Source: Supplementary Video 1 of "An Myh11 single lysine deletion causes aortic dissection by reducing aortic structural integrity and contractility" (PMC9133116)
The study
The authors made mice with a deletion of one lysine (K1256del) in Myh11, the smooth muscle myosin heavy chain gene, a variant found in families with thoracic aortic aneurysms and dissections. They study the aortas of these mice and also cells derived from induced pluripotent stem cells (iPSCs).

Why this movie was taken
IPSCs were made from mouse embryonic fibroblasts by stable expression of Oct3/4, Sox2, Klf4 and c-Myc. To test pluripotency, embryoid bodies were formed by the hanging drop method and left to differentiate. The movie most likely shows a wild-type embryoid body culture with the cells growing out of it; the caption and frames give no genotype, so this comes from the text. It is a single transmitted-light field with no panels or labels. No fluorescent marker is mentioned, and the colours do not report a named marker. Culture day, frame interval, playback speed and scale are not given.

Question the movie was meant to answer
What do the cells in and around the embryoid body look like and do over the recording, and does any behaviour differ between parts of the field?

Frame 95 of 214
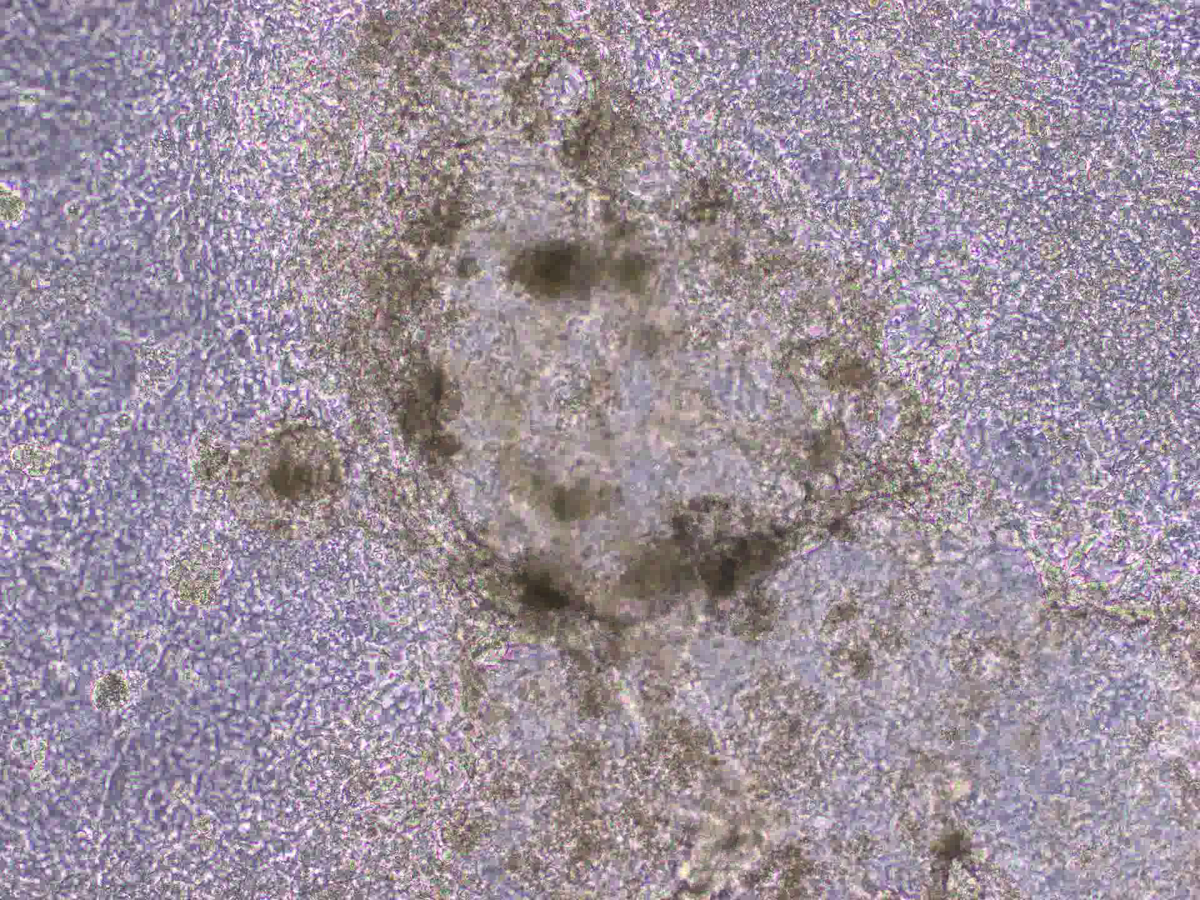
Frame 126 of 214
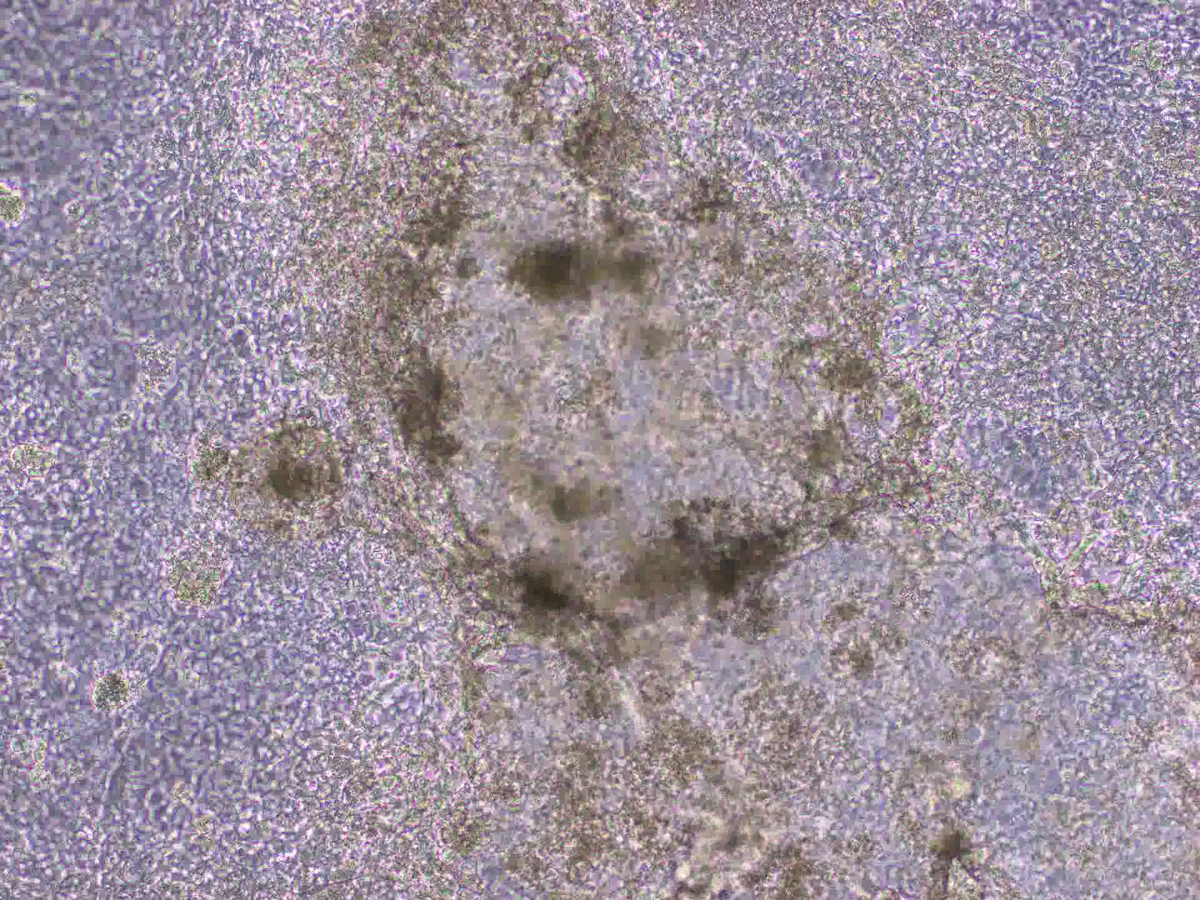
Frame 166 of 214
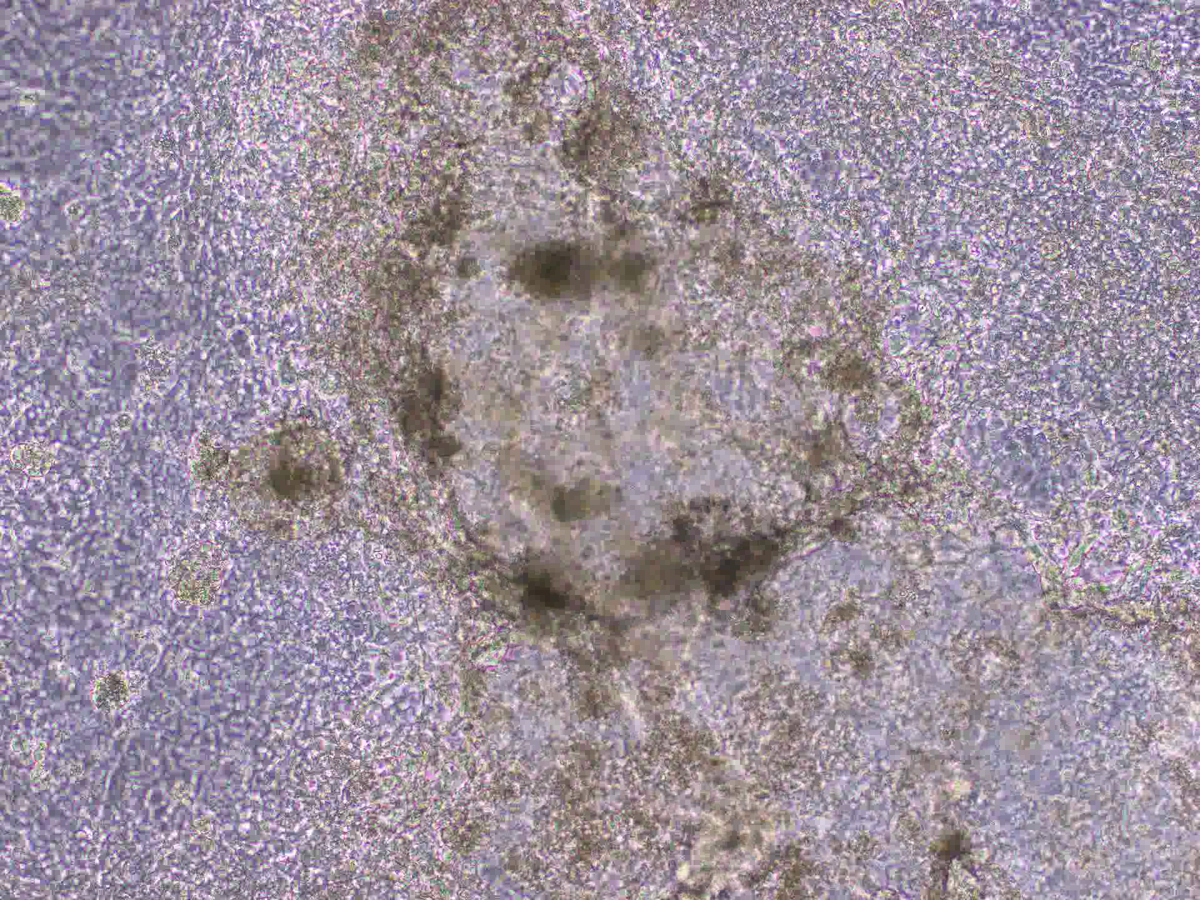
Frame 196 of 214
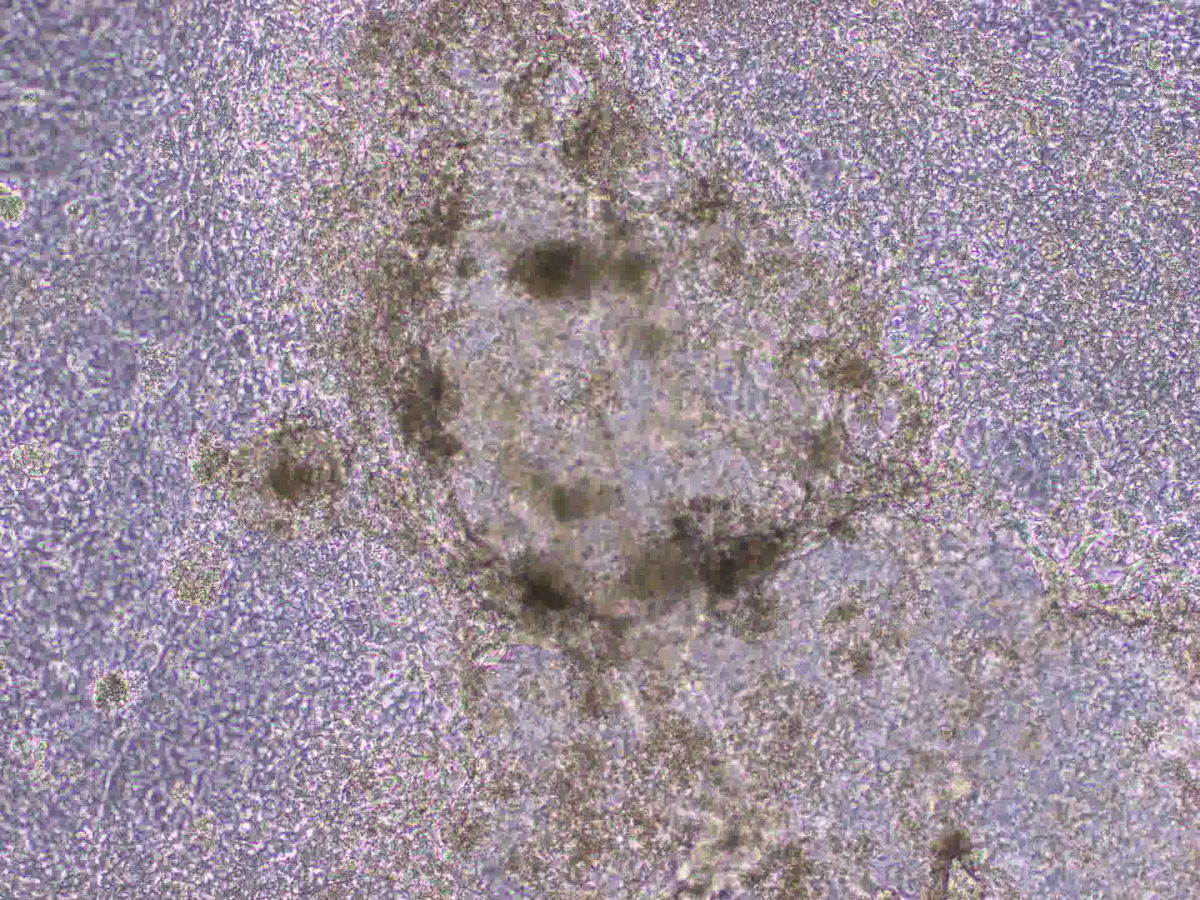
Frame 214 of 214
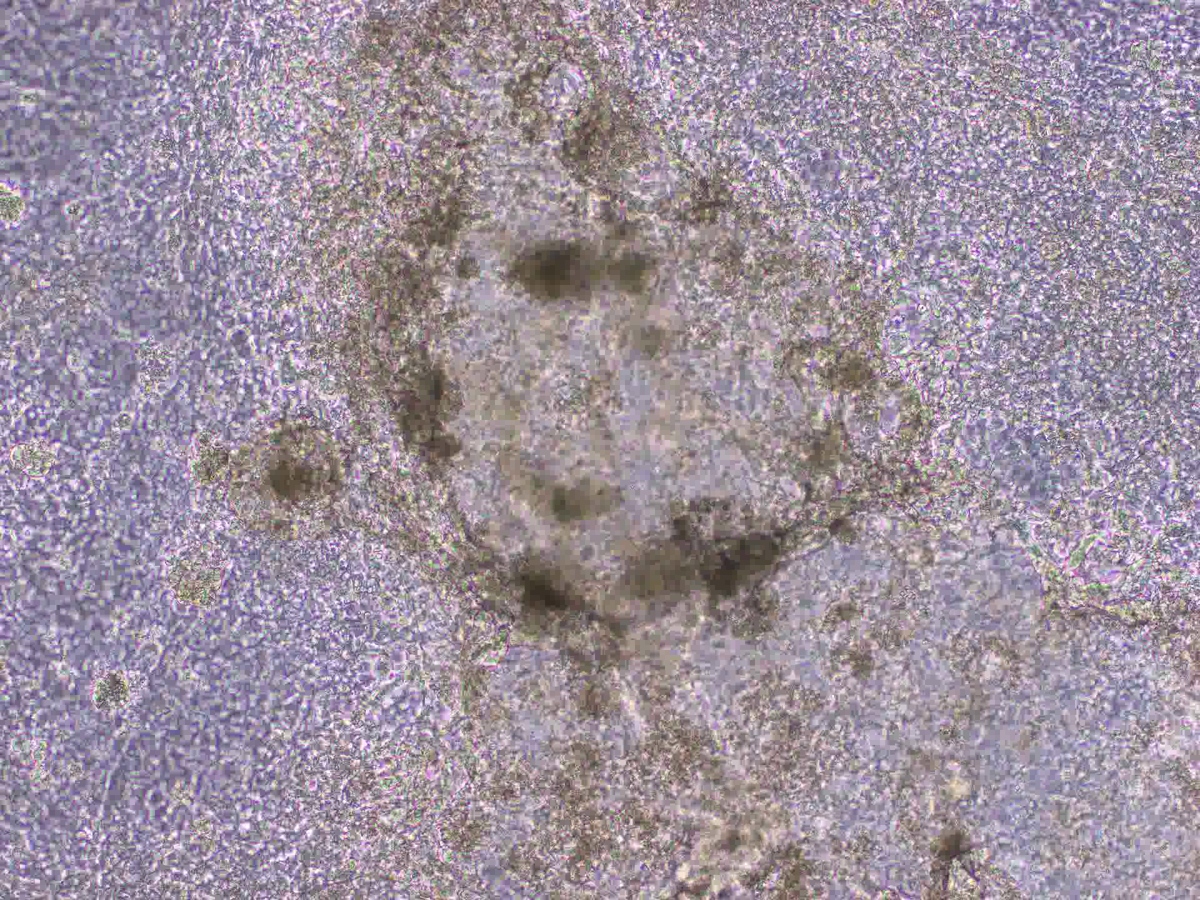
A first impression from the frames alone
The extra delay in fast beats sits mainly between column and mound. Motion timing from the notes: in the fast beats the column's lead over the mound rises from about one and a half to about three frames, then reverts. The strand's lag, about six frames, grows by only about half a frame. If the same wave took the same route, uniform slowing should stretch the longer downstream path by a similar proportion. Inference: either the column–mound junction is a weakly coupled bottleneck with rate-dependent delay, or in fast beats the wave enters the column or mound by another route. Rate-dependent slowing at weak junctions is known in cardiac tissue, most familiarly the AV node, but nothing here identifies nodal cells. A lead of one to three frames is close to the sampling limit.

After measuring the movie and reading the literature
Three fast beats start from a second site
In one beating clump of mouse stem-cell-derived tissue, all three faster beats, and none of the other eleven, begin at a different spot in the upper column, so that two neighbouring contracting patches swap order and then swap back.

What cannot be tested comes first. This is one recording of one wild-type embryoid-body outgrowth seven days after plating, with no voltage or calcium signal and a single run of fast beats. Cause is inference throughout.

The tissue beats 14 times. Most intervals are about 15.4 frames; three in a row are 12-13. The first reader saw the column lead the mound by more in those beats and suspected a slow junction or another route. The numbers hold for the lower-right column, whose lead over the core goes from 1.9 to 3.3 frames in 3 of 3 fast beats and then reverts, and the strand's lag grows by 0.6 frame. But the top of the column does the opposite: its lead falls from 2.8 to 2.1. A single 'column lead' does not exist.

What does exist is a swap. Patch A, upper left, contracts before patch B, lower right, in 11 of 11 ordinary beats; B contracts before A in 3 of 3 fast beats. This holds at three thresholds and in every smoothing and position tried. Column tissue leaves its ordinary path early before the three fast beats and after none of the ten others, so leftover relaxation is not the cause. Beats matched for compression phase still differ.

Some measurements limit the reading. A is the first strong site in only 7 of 11 ordinary beats; a left patch is first in 4. At the lowest threshold that patch also precedes B in 2 of 3 fast beats. Some early departures lie outside the column, and similar ones follow beat 11, after which rhythm was normal. A simple vertical-axis test of reversal was weak. So the swap of A and B is secure; B as the true origin is not.

I favour a brief shift of the earliest-activation site to or near B (about 72%). B's intervals run 10.7, 13.0, 12.9, 17.8, and the usual upper site returns after about one ordinary period, which fits resetting but is one cycle. Re-entry (12%) and an unseen origin or another entry (10%) remain. A bottleneck alone cannot swap the order, though added slowing from column to core is possible.

The paper reports only that the cells beat. Relocating pacemaker regions are documented in stem-cell-derived cardiac monolayers (PMC8920264); what is left as new is the setting and the local detail. Calcium or voltage mapping of A, B and the left patch over many minutes would decide.

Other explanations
1) Re-entry or echo from the strand or right limb to B: about 12%. For: previous strand to B is nearly constant in the run, 3.0, 3.2, 3.1 frames; right limb to B is 4.9, 5.1, 4.7. Against: such times are nearly as constant in ordinary beats (strand to A 6.3-6.9), so constancy is not specific; no bridging path was resolved. Not excluded.

2) Origin unseen (outside the field or focal plane), or the same origin with block near A, entering the column at B: about 10%. The motion data alone do not separate this from a focus at B. For: L may still move first at the 30% threshold in 2/3 fast beats. Against: the short first interval at B.

3) Same wave and route, with rate-dependent delay at a column-mound bottleneck as the sole cause: about 3%. Against: it cannot swap A and B, and the top's lead shrinks. As an ADDED effect it remains possible: B-to-core is 3.3 against 1.9 frames and strand lag grows 0.6 frame. The moved origin removes a clean reference.

4) Leftover relaxation, passive pull or compression: about 3%. Against: the previous-beat controls and phase-matched beats.

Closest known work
NEAREST: PMC8920264 (opened, parts): stem-cell-derived cardiomyocyte monolayers on microelectrodes; 'pacemaker translocations', relocation of the pacemaker region across consecutive beats, in 21 of 30 recordings. Same: the origin relocates between beats. Left as new here: only the setting, an unlabelled mouse iPSC embryoid-body outgrowth, and the local picture of two named patches swapping order for a three-beat fast run.

PMC9541716 (opened, passages): murine ventricular monolayers; the origin switches abruptly and often. Larger changes of origin go with longer intervals, but weakly (rho 0.169). Here one switch came with a short interval (12.2) and the return with a long one (16.0), so this is not a real contradiction.

PMC4452796 (opened, passages): neonatal rat monolayers; 1.3-2.8 activation sites per dish by calcium mapping, and re-entry in some on glass. Differs in cells and readout.

PMC5583397 (opened, passages): optical-flow convergence maps active contractile centres and waves in unlabelled iPSC cardiomyocytes. Same method idea; no order swap in a fast run in the passages read.

PMC12900431 (not opened; abstract): phase resetting in hiPSC-cardiomyocyte spheroids.

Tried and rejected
Whole-region timing showed only a shrinking lead; finer flow showed different parts shifting in opposite directions. A straight vertical-axis reversal test was weak: onset against y, rho +0.15 to +0.49 slow and -0.07 to -0.18 fast; so I claim an A-B swap, not a reversed planar wave. Raw kymographs were too coarse for shifts of about 0.5 px. Motion energy is contaminated by the compression cycle. Mound-junction onset at 30% is distorted by the diastolic ramp. The idea that takeover by acceleration contradicts published monolayers was dropped: two switches, one short and one long interval, against a weak published correlation. Fixed strand-to-B time as proof of re-entry was dropped because ordinary beats are nearly as fixed.

